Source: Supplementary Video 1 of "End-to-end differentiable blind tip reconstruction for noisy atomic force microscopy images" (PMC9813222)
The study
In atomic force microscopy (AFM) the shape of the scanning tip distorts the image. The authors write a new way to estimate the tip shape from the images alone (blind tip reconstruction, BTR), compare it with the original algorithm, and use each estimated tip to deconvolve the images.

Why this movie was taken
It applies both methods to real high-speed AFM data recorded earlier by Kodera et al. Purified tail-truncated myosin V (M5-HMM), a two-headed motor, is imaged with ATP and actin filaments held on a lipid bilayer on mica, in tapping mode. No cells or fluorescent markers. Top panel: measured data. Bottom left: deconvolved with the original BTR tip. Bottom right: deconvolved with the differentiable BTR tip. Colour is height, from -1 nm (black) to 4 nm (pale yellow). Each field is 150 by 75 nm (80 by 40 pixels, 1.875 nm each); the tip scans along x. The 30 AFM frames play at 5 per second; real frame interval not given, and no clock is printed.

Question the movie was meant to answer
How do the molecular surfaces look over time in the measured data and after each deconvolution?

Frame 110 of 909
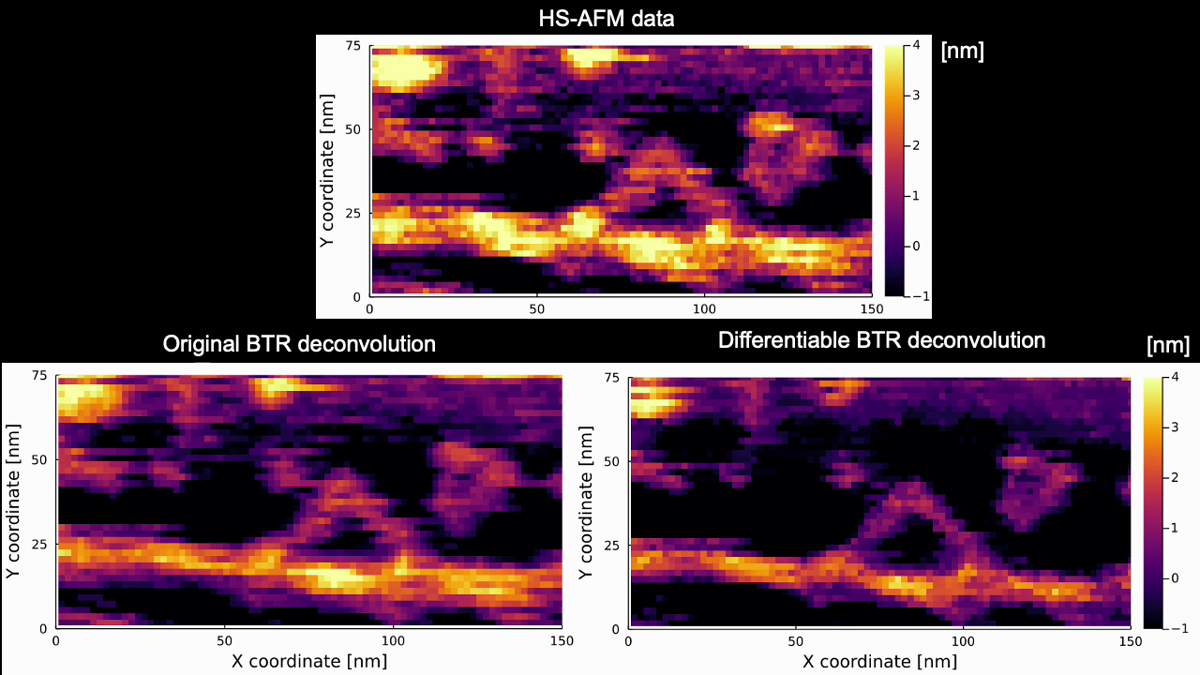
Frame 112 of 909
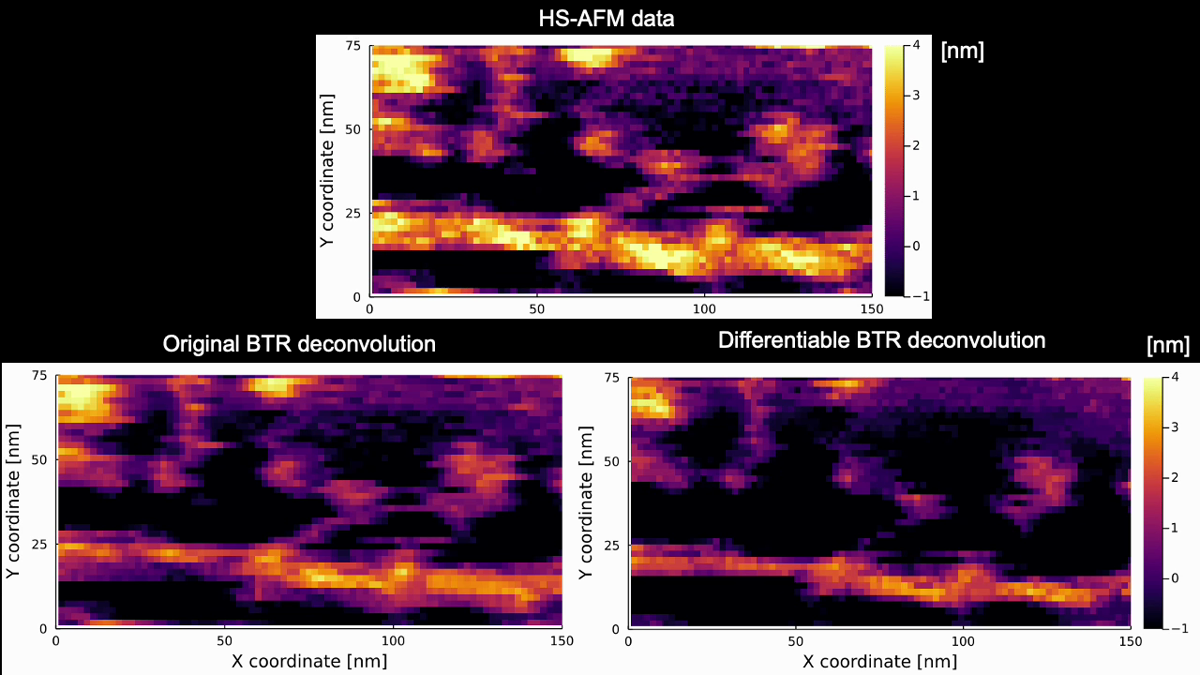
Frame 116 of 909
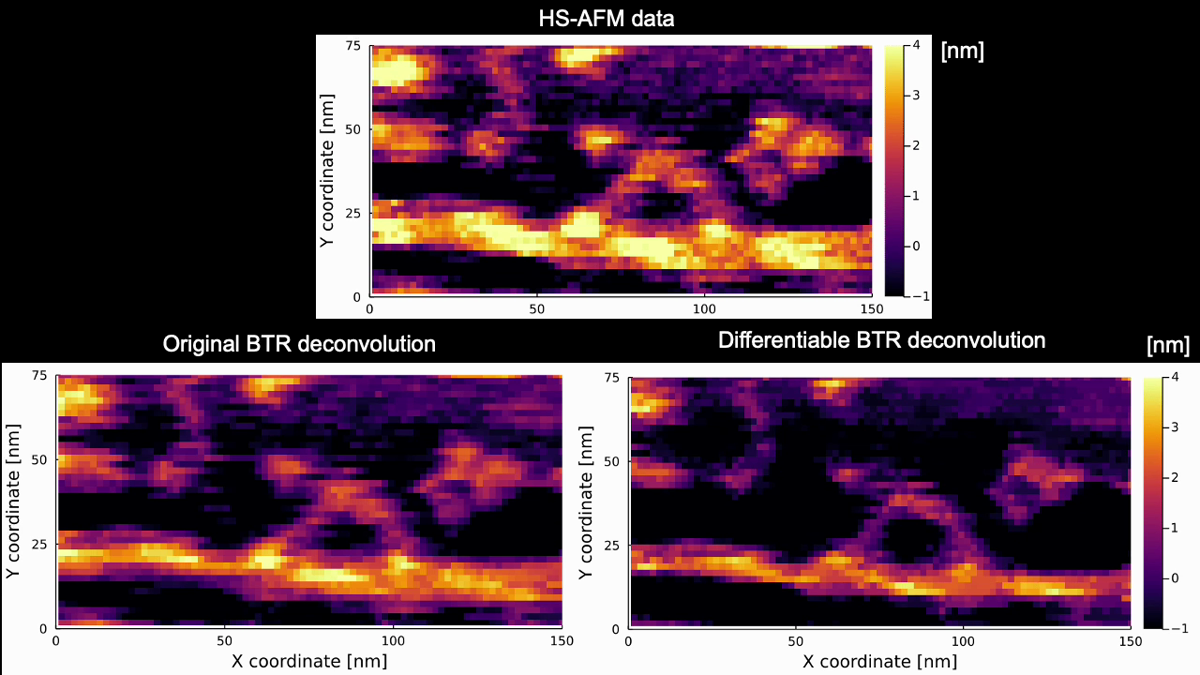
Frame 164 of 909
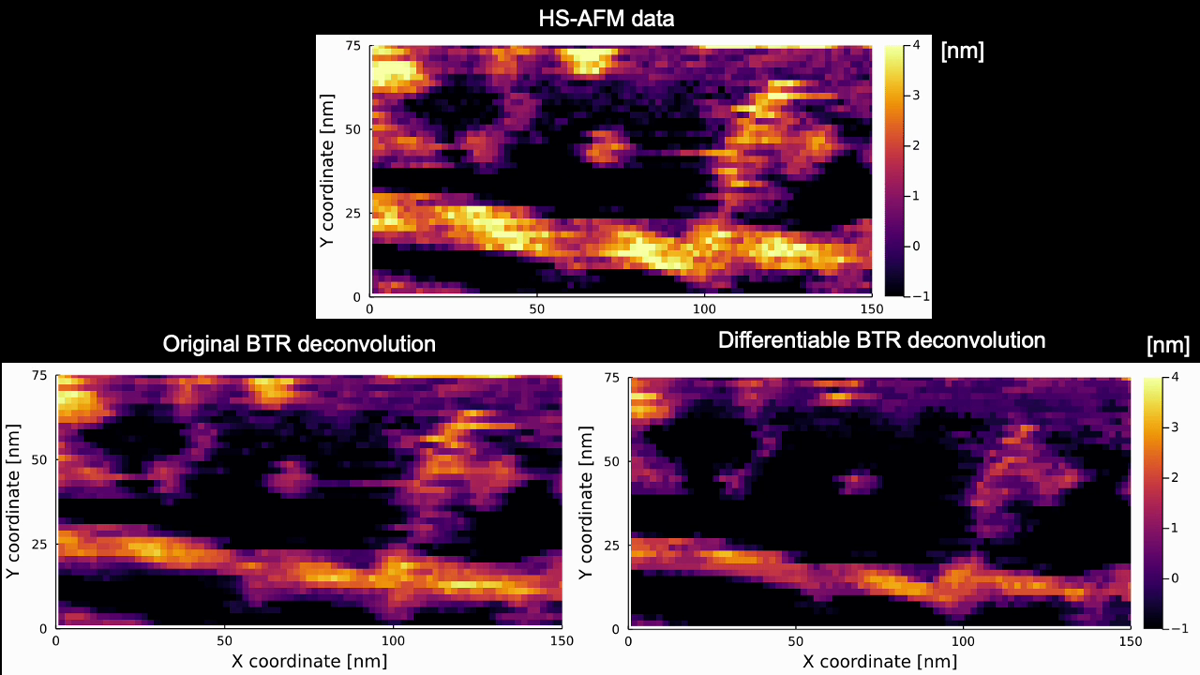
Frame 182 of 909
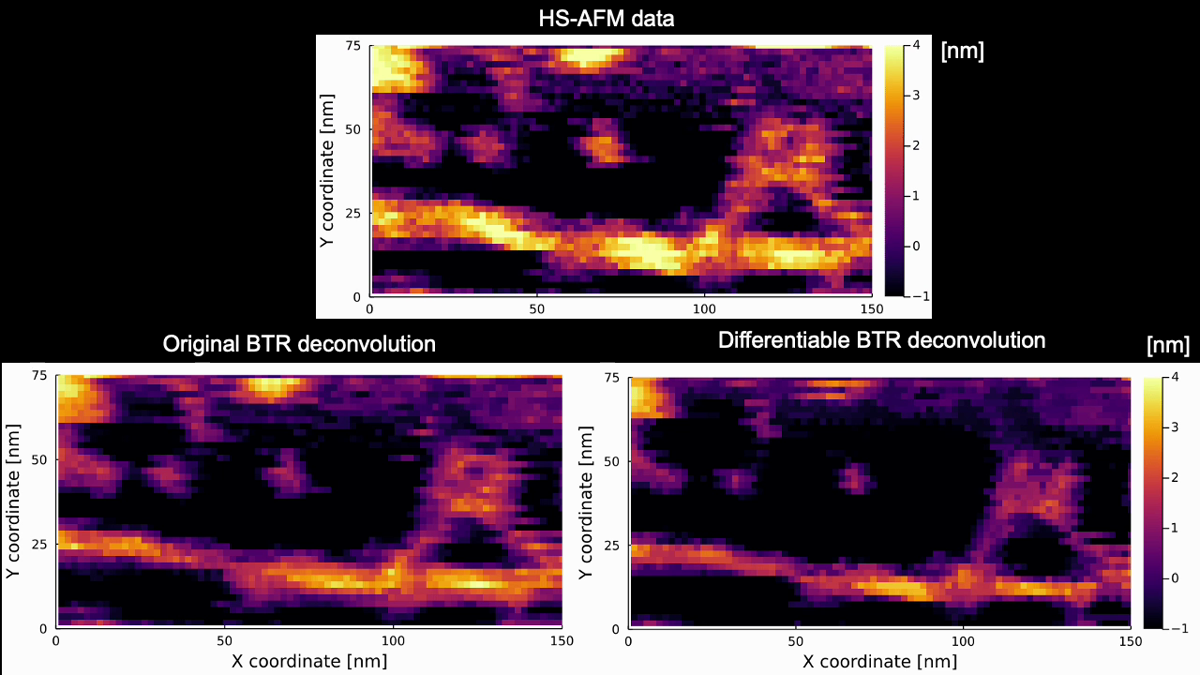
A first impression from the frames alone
Leading-leg disturbances cluster late in the wait, yet the trailing head is the one that leaves. Seen: for most of the sampled early wait both legs can be followed, apart from one narrow interruption (frames 19-23) and some noisy scans. Streaks then appear at the junction (frame 281, a replay of the scan before 104-110). The leading leg is lost for one scan (112) and again over two scans (135, 146; the first replayed at 321). It recovers (332, 156), and a few scans later the trailing head is gone (164). Established: strain between the heads slows ADP release from the front head, and the rear head normally leaves after binding ATP. Inference: the leader may have been testing or changing its grip, for instance before or around phosphate release, and re-established a strained two-head state shortly before the step. Chance, or worsening tip contact late in the record, could give the same order in one molecule.

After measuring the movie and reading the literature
Waiting motor's front foot lifts once, then returns
In one molecule of a two-legged myosin V motor, the front foot clearly left its actin track once and came back to the same place before the rear foot stepped; this matches the known 'foot stomp', and one event in one molecule cannot tie it to the coming step.

The tests that the timing claim needs, many molecules aligned to the step and a change of tapping force, cannot be run: there is one molecule, one step and no other movie. The clustering statistics that can be run do not support it. Two events in 27 waiting scans give p about 0.10, and counting the brief early gap gives 0.25-0.40; only treating scans 23 and 24 as separate events gives p=0.029.

What is seen is 1 clear loss of the front head. The file is 30 scans replayed five times. In scans 23 and 24 the front head's height on actin drops from 2.92±0.39 nm to 0.62 and -0.03 nm, the neck goes with it, and the rear head stays. No displaced bump appears along the filament, and both deconvolved panels show the same loss, though they derive from the same data. In scan 25 the head is back within about 1 nm of its old site. Three intact scans follow, about 0.44 s by the frame time given for apparently the same recording. Then the rear head leaves at scan 28.

The other reported loss, scan 19, is weaker than the first reader thought. Only two neck lines are missing, the head is within its normal range, and the whole strip along actin is low in that scan. It is probably an imaging dip.

Noise on the bilayer, actin and adsorbed proteins does not rise in the lost scans. Against a clean front-leg event, streaks lie on the junction in scans 17, 23 and 24, and the rear neck is also dim in scans 19 and 24. The tip may have helped lift the leg; that is untested. Nucleotide state cannot be seen.

The behaviour is known. Ando's review of the original work describes 'foot stomps' in this assay at the same field size: the leader briefly detaches and rebinds, about three times as often as the trailing head stomps, and swings when the trailing head leaves. They argue that phosphate has already gone, which counts against the phosphate-release reading. Scattering microscopy saw such detachments in only about 3% of steps at 1 µM ATP, and a later model treats them as a memoryless side path. The passages read in the source paper, its one real-data figure and its supplement text do not mention them.

Verdict: one clear foot stomp of a known kind, one doubtful dip, and a timing that chance explains.

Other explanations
1. Tip nudges a weakly held, strained front leg. About 40% as a contributor. For: streaks at the junction; trailing neck also dim in scan 24; Andrecka et al. name tip interaction as a possible reason AFM sees more leading-head detachments. Against: noise on bilayer, actin and adsorbed proteins is not raised. The deciding test, varying tapping force, cannot be run here.
2. Imaging dropout with the head bound throughout. About 7% for scans 23-24; about 65% for scan 19, where the head is within range and the whole strip is low. Against for 23-24: two scans, head gone, neighbours normal.
3. Worsening tip contact late in the record. About 10%. Controls flat; leading leg normal in scans 25-27.
4. Leading-head disturbance causes or heralds the step. About 5%. For: order and closeness. Against: one clear event, three intact scans between, p about 0.10 or weaker, no trend of junction relative to actin (rho -0.06, p=0.77). A trend against streptavidin exists (rho -0.55, p=0.006) but is most simply drift of actin with motor.
5. Grip change before or at phosphate release. About 7%; nucleotide state is invisible here. Against: Ando and Kodera argue phosphate has already left the leader before stomps. For: Fuchigami and Takada's preliminary note that a scan a few frames earlier fits lever-up better than scan 27 does.

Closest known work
Nearest: PMC4256461 (opened), Ando's review of Kodera et al. 2010. Same assay, 1 µM ATP, 7 fps, 150x75 nm, 80x40 pixels: during the two-headed wait the leading head frequently detaches and rebinds ('foot stomp', about 3:1 over the trailing head), then swings when the trailing head leaves. Its Fig. 10a settings match, so it may be the same recording (inferred; figure not viewable here). Left over as new: only the timing within the wait, which is not supported here.
PMC4391024 (opened): leading-head detachment in about 3% of steps at 1 µM ATP by scattering microscopy; attributed to binding equilibrium; suggests lower ATP or tip contact for the AFM excess.
PMC7054003 (opened): model with leading-leg stomps, detachment rate 1.5 per s, Poisson; predicts no late clustering.
PMC9100425 (opened): apparently the same recording, 146.7 ms per frame; infers lever-down leader just before release. No stomp in the passages read.
PMC5647391 (opened): cites AFM work where leading-head detachment gave no forward or backward move.
PMC3601099 (abstract only): spontaneous leading-head detachment and back steps in myosin VI.
Kodera et al. 2010 itself was not found in the searches and not opened.

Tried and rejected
Repeats from later frames: replays only. Raised scan noise as the cause: not found in four controls. Head slid along actin: no new bump. New binding site after the stomp: none, within about 1 nm. Drift of junction before the step: none relative to actin; the trend against streptavidin is most simply filament drift. Late clustering: not significant by event. Scan 19 as a clean detachment: rejected, head within range and whole strip low. Threshold dependence: the lost set is stable to 0.5 nm apart from single rows; at 0.8 nm extra rows appear in scans 3 and 12 too.

